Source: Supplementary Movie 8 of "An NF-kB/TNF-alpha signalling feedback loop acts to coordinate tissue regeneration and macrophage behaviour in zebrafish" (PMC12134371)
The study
The authors cut the tailfin of living, anaesthetised zebrafish larvae, film macrophages, and test how NF-kB and TNF-alpha signalling affect their behaviour and fin regrowth, using inhibitors, mutants and transgenic lines.

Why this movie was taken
It is the control for the uninjured condition, to be compared with uninjured tails treated with NF-kB pathway inhibitors (BMS-345541 or JSH-23). The tail has not been cut and points to the left. Macrophages are red; the paper's macrophage label is mCherry driven by fms:gal4; UAS:NfsB-mCherry. Red marks the cells and does not report signalling activity. Single panel; the small box at top right is an overview of the imaged field. The printed clock (hours:minutes:seconds) runs from 0:00:00 to about 18:20. Scale bar 50 µm. The exact age and frame interval are not given for this movie; the paper's main injury experiments use larvae about 3 days old. Identification as the control rests on file order and caption, since the frames carry no treatment label.

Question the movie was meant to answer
How do macrophages in an uninjured, control tailfin look and behave over time?

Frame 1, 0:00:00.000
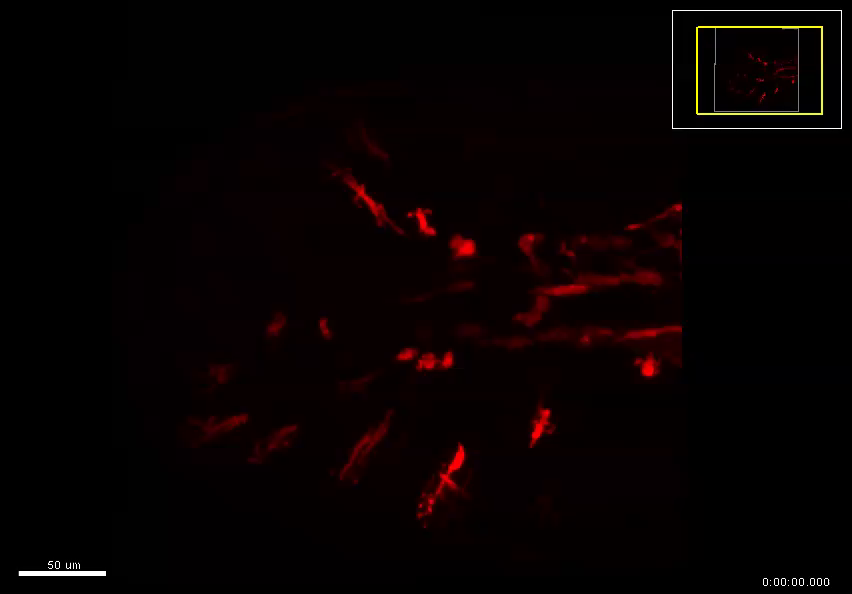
The uncut larval tailfin is a thin double sheet of epidermis enclosing sparse mesenchyme and actinotrichia, the radiating collagen fibrils that stiffen the fin fold before bony rays form (PMC5805328), with the notochord tip, muscle and caudal vessels ending at its base. Macrophages live in this tissue as sentinels: they probe their surroundings with protrusions, clear debris, and in wounded fins crawl toward damage cues. NF-kB signalling controls many inflammatory genes, including TNF-alpha. This movie asks how macrophages behave without a wound or an inhibitor, so that any drug effect on resting cells can be recognised. mCherry marks the cells but does not report NF-kB or TNF-alpha activity.

At the start, the macrophages are scattered, with no gathering along the distal fin edge, as expected without a wound. Many in the fin fold are stretched and branched, and lie along lines fanning out from the tail tip, probably guided by the actinotrichia or the narrow spaces between them. A few near the fin base are compact and rounded, so resting cells already vary in shape. The dimmer, long strands along the trunk axis are less certain: they may be deeper macrophages squeezed along muscle or vessels, or pigment-lineage cells, since fms (csf1ra) reporters also label xanthophores (PMC10997200). A single frame cannot show which cells are migrating.

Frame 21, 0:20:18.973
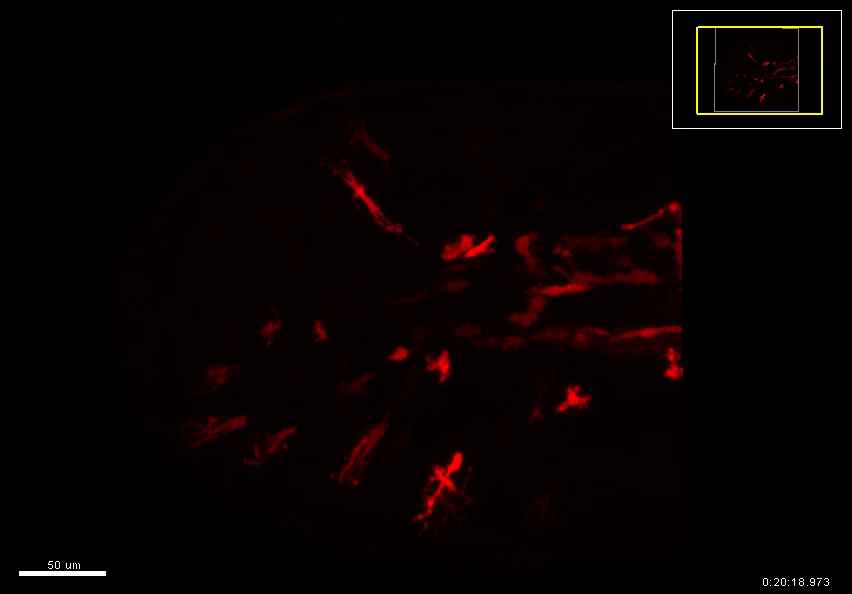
Without a wound, a few macrophages near the fin base already patrol while most fin cells hold position. The ventral one first draws in its arms, then by about 14 minutes stretches a long, forked protrusion toward the trunk. By 20 minutes its rear has followed and it is compact again, roughly 25 µm from its start. This extend-then-retract cycle probably reflects actin-driven protrusion followed by actomyosin contraction of the rear.

On the dorsal side, a branched macrophage shortens, crawls up to its rounded neighbour and touches it. A slender cell then lies on the trunkward side of the pair, so the newcomer may have slid past, although their overlap makes identity uncertain. A third cell elongates toward the trunk. All three move away from the fin edge, so nothing suggests recruitment to it.

The elongated fin-fold cells remain anchored, with the large ventral one remodelling only its fine processes. The dim trunk strands also stay within about 1 µm of their start, which argues against actively migrating macrophages there but does not settle their identity.

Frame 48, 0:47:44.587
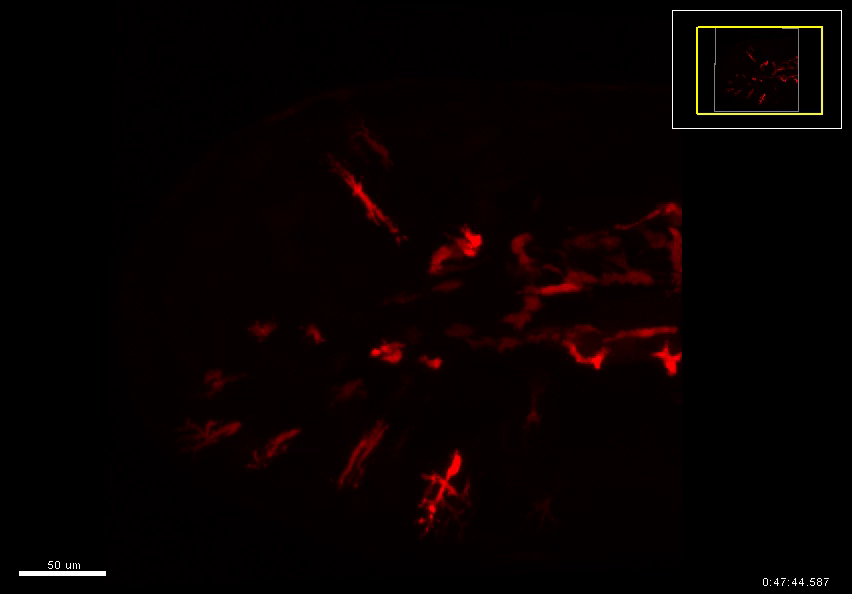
The mobile macrophages are patrolling in loops, moving between neighbours and the trunk margin without heading for the fin edge. The dorsal slender cell leaves its rounded neighbour, crosses roughly 20 µm to a dim curved cell at the trunk, branches there, then returns and lies over the neighbour again by 42 minutes. This separation supports two overlapping cells, with the mobile one having slid past.

Near the midline, a compact macrophage stretches trunkward and resolves into a small cell that stays and a long one that leaves. These were probably two overlapping cells; no rounding before division is visible. By 47 minutes the mobile one has turned back to the next cell distally, so the earlier outward-from-edge bias was not sustained.

The ventral patroller reaches the trunk margin, compacts, then spreads along it, perhaps using vessel or muscle as a track. Brief contacts could serve local sampling, but no transfer or engulfment is evident. The branched fin-fold cells remain anchored.

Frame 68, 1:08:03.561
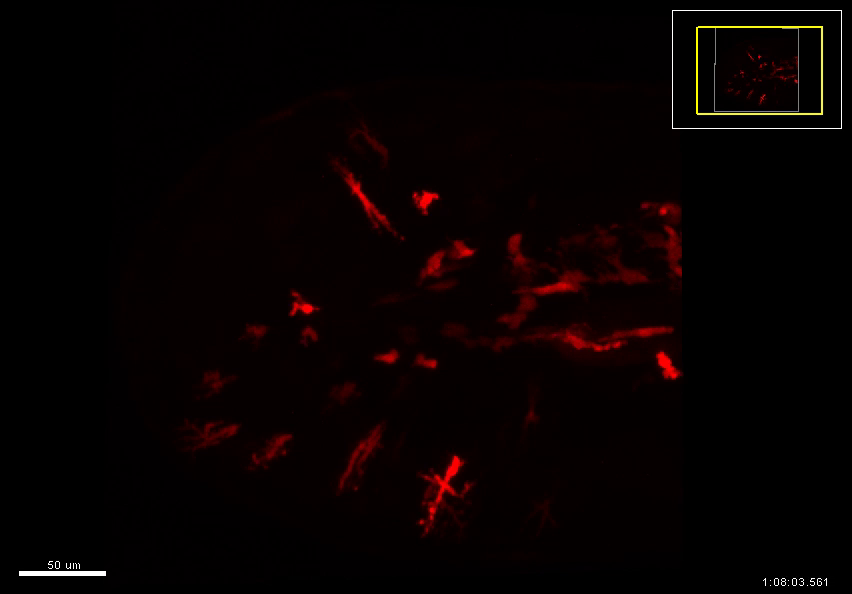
Two patrolling macrophages now head outward into the fin fold, so resting patrol has no fixed direction. The midline one leaves its compact neighbour, crosses the fin mesenchyme, passes close to the more trunkward of two dim fin cells and lies just dorsal to it by 1:08, about 55 µm from its start. The dorsal one leaves its neighbour and reaches open fin about 35 µm away. Both neighbours stay behind intact, strengthening the overlap reading. The dorsal cell does most of its travel before 55 minutes and then slows. The midline cell covers about 30 µm by 55 minutes, reshapes with little progress until about 1:00, then advances roughly 25 µm more by 1:08, so the two are not paced together. The tissue was imaged only about every 7 minutes, so these are average steps. Both remain short of the edge and nothing gathers there.

The ventral patroller flattens from an arc into a thin cell along the trunk margin, supporting use of a track. Farther trunkward, a branched macrophage rounds into a smooth, compact body by 55 minutes and is two-lobed with nearly equal halves at 1:08. Rounding and then pinching would fit mitosis, but the halves are still joined, so renewed protrusion remains possible. The elongated fin-fold cells remain anchored.

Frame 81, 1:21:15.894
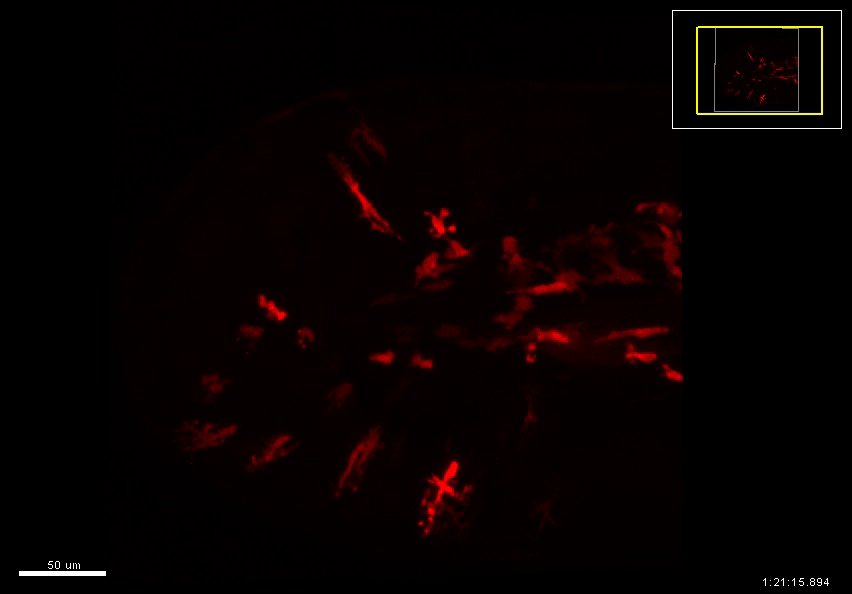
A trunkward macrophage has probably divided: the two-lobed body has become two bodies, lying close together at 75 minutes and clearly apart by 81, with the distal one stretching along the trunk margin. The order, a smooth round body, then two nearly equal lobes, then two cells, is what mitosis and cytokinesis would give. Two overlapping cells parting, or one entering from outside the imaged region, remains possible because no nuclei are labelled and the second body lies partly beyond the imaged boundary.

The ventral patroller probably reverses along the margin: its thin profile is little changed at 75 minutes, but by 81 a compact body lies about 25 µm distally, with small lobes beside it in the ventral fin. It made that move within the roughly 7 minutes between images.

The dorsal patroller returns about 15 µm to its neighbour. At 75 minutes a fine process joins or nearly joins them, possibly a sampling contact. The midline patroller instead moves about 17 µm farther outward, still short of the edge. Fin-fold cells remain anchored, so patrol is individual, without collective recruitment.

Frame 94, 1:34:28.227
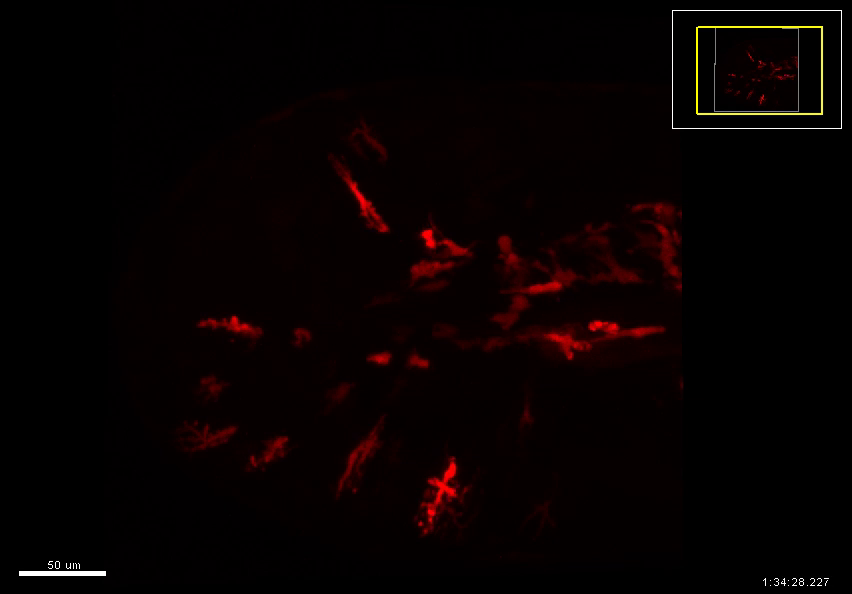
Patrolling macrophages keep searching individually. The midline one moves onto the more distal of the two dim fin cells, then stretches outward over it, its centre now about 25 µm farther on. This is its third outward advance, but it still stops short of the edge and no other cell follows.

Along the trunk margin, the distal of the two probable daughters crosses the dim elongated strand by 1:30 and is compact and lobed beside it by 1:34. The strand keeps its place and shape, so they are separate cells. The other body has mostly left the imaged region, only a trace remaining at its boundary, so the fate of the pair cannot be followed further.

The ventral patroller withdraws its fin-side lobes and forks trunkward, reversing again. Its small loops could be vacuoles or curled protrusions. The dorsal patroller pulls in its lobes and compacts against its neighbour, probably by actomyosin contraction. The fin-fold cells remain anchored.

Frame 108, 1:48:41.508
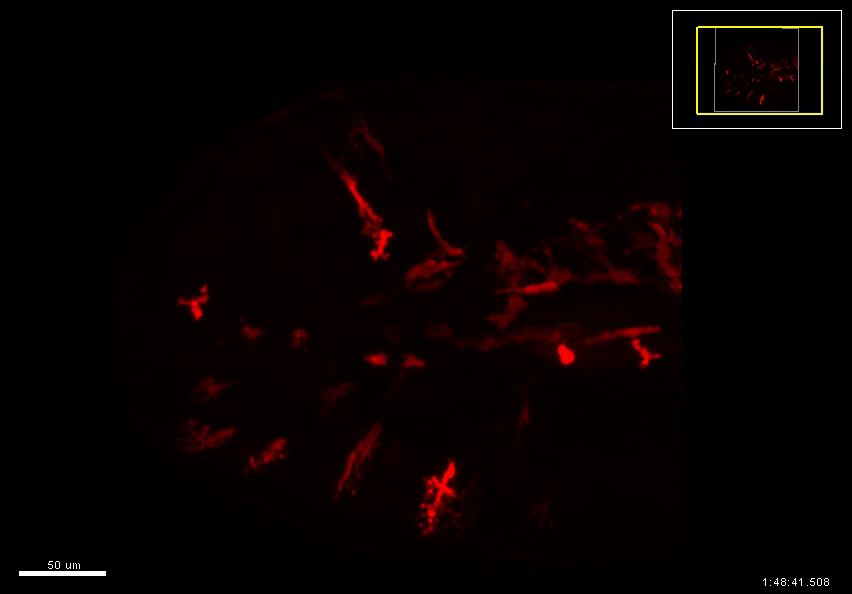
Patrolling macrophages are moving between resident neighbours, pausing beside them and leaving them intact. The dorsal one leaves its curved, slender neighbour, crosses about 25 µm of fin and reaches the inner end of the anchored elongated macrophage by 1:48. The midline one leaves the dimmer branched cell, which reappears whole, and ends about 25 µm farther outward and dorsally as a small three-armed cell, still alone and short of the edge.

The ventral patroller draws in its fork and rounds up into a smooth body just off the trunk margin, probably through cortical actomyosin contraction; this could be a turning pause or precede division. The lobed trunkward cell crosses back over the strand and re-branches about 30 µm away. A bright body also appears at the imaged region's boundary at 1:41 and is gone by 1:48, so cells pass in and out there.

The trunk tissue itself is creeping toward the fin tip: its dim strands, and the compact cells beside the midline, have together moved about 13 µm distally since the start while the ventral fin-fold cells have stayed put. Their shared step and constant shape suggest that they ride with growing or straightening tissue instead of crawling. Patrollers travel farther than this between single images.

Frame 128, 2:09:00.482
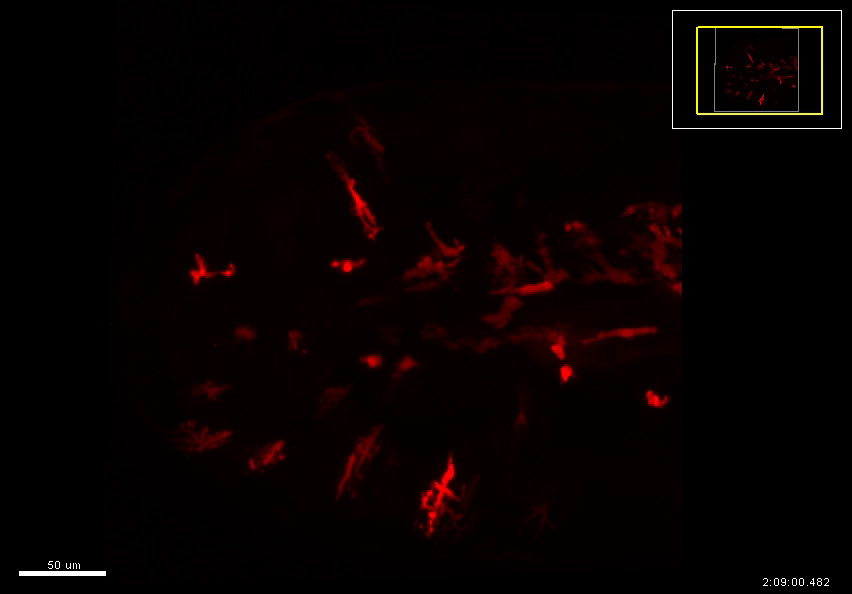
The ventral patroller has probably divided at the trunk margin. It stays round and smooth until at least 1:55. By 2:01 it is a two-lobed body with a narrow waist, and by 2:09 two bodies with nearly equal total signal lie about 14 µm apart, barely joined if at all. Rounding, then pinching into equal halves, fits mitosis followed by actomyosin-driven cytokinesis, and repeats the sequence seen in the trunkward cell an hour earlier. In other larvae at 56–72 hours, about 11% of macrophages divided within 16 hours (PMC7237208), so division without a wound is plausible. Without labelled nuclei, two overlapping cells parting remains possible.

The other patrollers continue independently. The dorsal one leaves the elongated macrophage, which stays intact, and compacts about 20 µm farther out. The lobed trunkward cell leaves the margin, draws in its arms and moves about 25 µm into the ventral fin. The midline cell shifts dorsally, then extends a process toward the trunk, ending its outward run short of the edge. Fin-fold cells remain anchored, remodelling only their fine processes.

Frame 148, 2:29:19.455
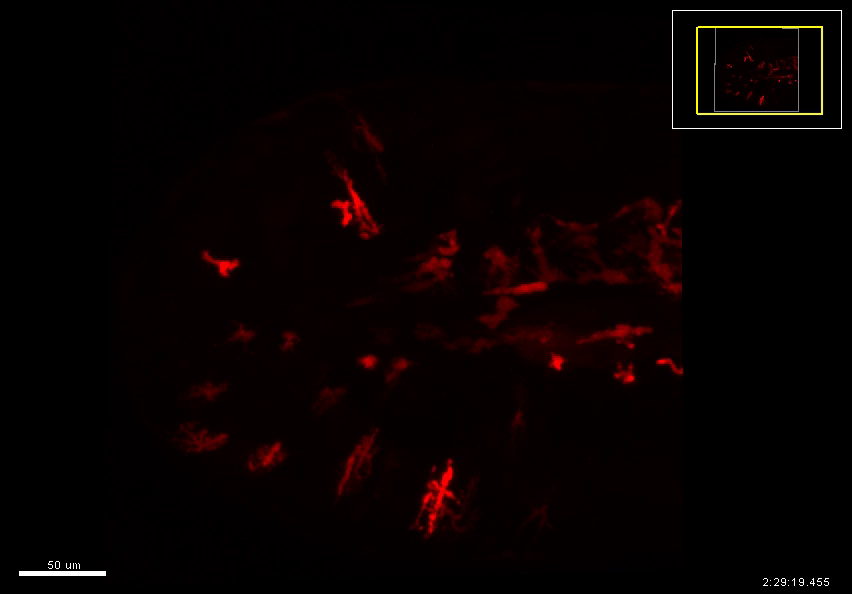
Patrolling macrophages revisit anchored ones and share the trunk margin. The dorsal patroller turns back, travels about 30 µm dorsally, points an arm at the elongated macrophage by 2:22 and lies against its flank by 2:29. This second visit could be contact sampling or a shared path. The midline cell follows its trunkward process, drawing its arms into a compact body, so its outward run has reversed.

The two probable daughters go separate ways. The trunkward one spreads arms along the margin and dims by 2:16, then is lost as the neighbouring strand becomes brighter and longer at 2:22; by 2:29 a lobed bulge sits midway along the strand, so it probably crawled onto it. The other briefly shows two lobes at 2:22 but is a single star-shaped body by 2:29 with no gain in signal, so it was one cell changing shape. Two cells behaving independently support the division reading.

The ventral trunkward patroller returns about 20 µm to the margin, while another macrophage enters from outside the imaged region, so counts here do not measure division. Fin-fold cells remain anchored, remodelling their processes, and none gathers at the edge.

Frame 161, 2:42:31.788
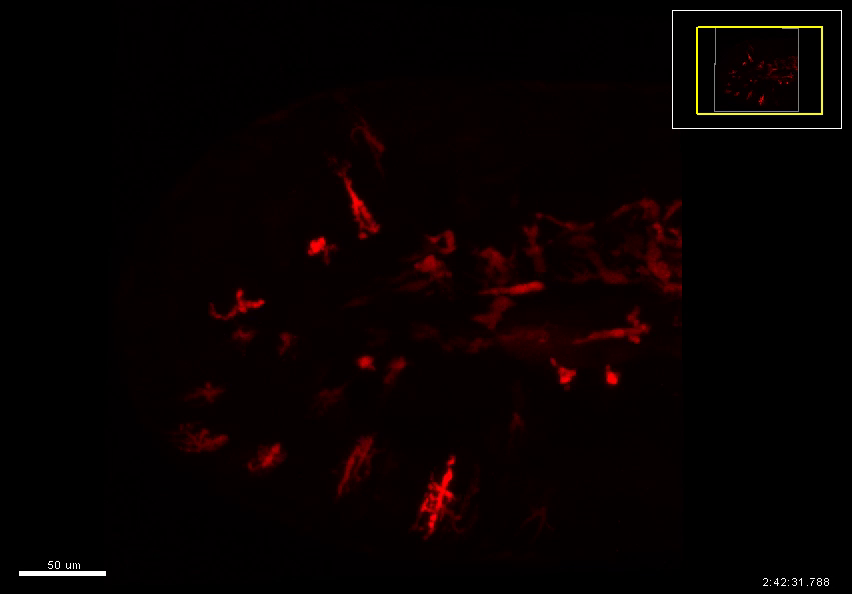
Patrolling macrophages break off contacts and turn back along routes already crossed, as local search without a wound cue would predict. The dorsal one leaves the elongated macrophage's flank by 2:36, stretches into a lobed body, and is compact with short arms by 2:42, about 25 µm away; its twice-visited neighbour stays intact. The midline cell thins to a rod, moves about 25 µm ventrally toward the dimmer branched cell it left earlier, then extends long, divergent arms, probably actin-driven, sampling several directions before committing to one. Unchanged images from 2:36 to 2:40 are probably repeats, so I read no pause there.

Along the trunk margin, the strand's inner end thickens and then forks, supporting a mobile macrophage on it. Just ventral, one cell extends an arm while another rounds up, without dividing. The cell at the imaged boundary has left it or joined this group; shape alone cannot say which. Fin-fold cells remain anchored, and none gathers at the edge.

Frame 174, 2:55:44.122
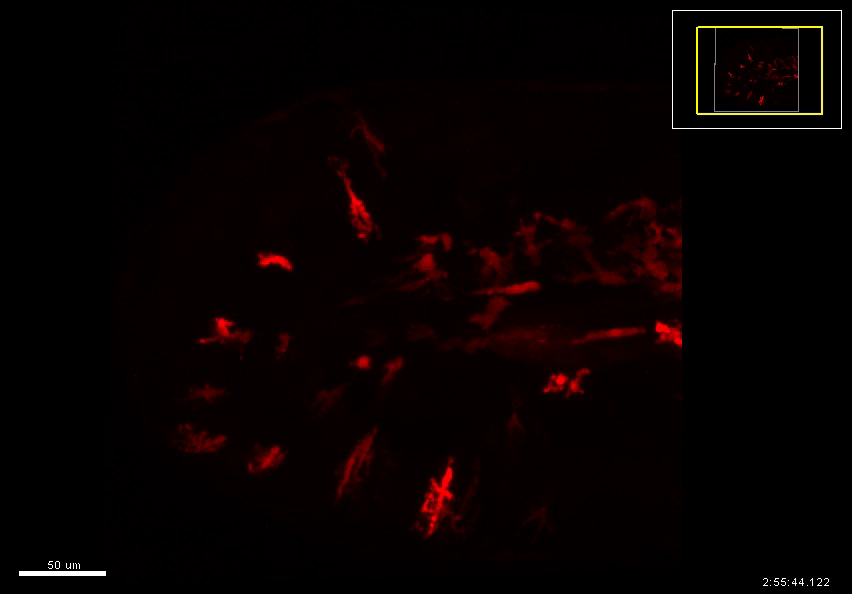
Patrolling macrophages keep meeting and parting. Just ventral to the trunk margin, the cell that had rounded pushes out lobes by 2:51 and crosses about 20 µm to its neighbour, touching or overlapping it by 2:55. Its earlier rounding was therefore probably a pause or turn rather than mitosis.

A mobile macrophage has separated from the dim strand: the forked end is gone, a lobed body lies just ventral to it at 2:51, and the strand remains thin and whole. This strengthens the reading of a traveller passing over a separate, non-crawling structure, which moves only with the slowly advancing trunk, now about 20–25 µm distal to its start. The bright body at the imaged boundary at 2:55 may be this traveller or a newcomer, since signal was already there at 2:51.

The midline cell draws in its divergent arms and returns to the dimmer branched cell, then extends new processes outward. The dorsal cell changes from lobed, with a trailing tail, to a smooth crescent about 25 µm farther out, probably retracting its rear. Anchored cells stay put, and none gathers at the edge.

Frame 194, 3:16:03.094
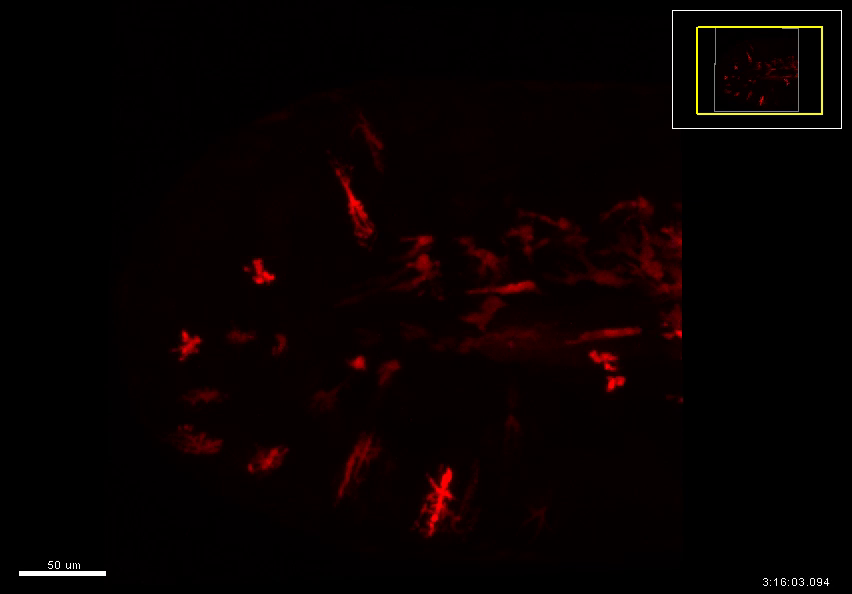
Patrolling macrophages show that meetings near the trunk margin are temporary. The touching or overlapping ventral pair has parted to about 25 µm by 3:02. Both then travel trunkward, the distal one closing in while the other turns ventrally, so by 3:16 they lie close together as two lobed bodies just below the dim strand. Their common direction could reflect a shared path or a local cue, and one brief episode cannot separate these. At the imaged boundary, bright macrophage material spreads ventrally, extends a thin arm by 3:13, then largely leaves the region by 3:16, more traffic that local counts would miss.

The midline cell leaves the dimmer branched cell, which remains whole, and moves about 20 µm outward, becoming star-shaped but still short of the fin edge. The dorsal crescent reopens into several lobes, moves outward, then turns ventrally and compacts, with little net progress. The anchored fin-fold cells only remodel fine processes, and no cells gather at the edge.

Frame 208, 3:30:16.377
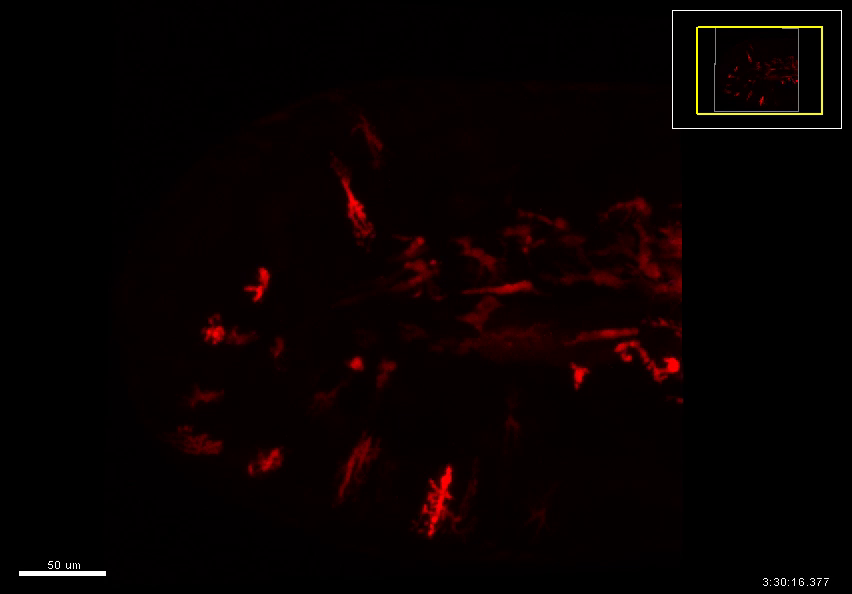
Patrolling macrophages near the trunk margin swap partners, so the ventral pair's shared trunkward course was brief. By 3:23 one has turned back distally while the other reaches an arm to the dim strand's inner end; by 3:30 they are about 35 µm apart. The trunkward one then curls into a hook, linked by a thin, beaded process to a round, bright macrophage that appeared at the imaged boundary by 3:23. This could be a sampling contact or simply overlapping arms; which cell owns the process is unclear, and no transfer is visible. The split argues against a lasting local attractant.

The midline cell stretches to the dimmer branched cell by 3:23 and compacts against it by 3:30, about 17 µm trunkward. This repeated return suggests a small home range. The dorsal cell forks, then partly retracts, with little net travel. The large ventral anchored cell withdraws side arms without moving its body, and none gathers at the fin edge.

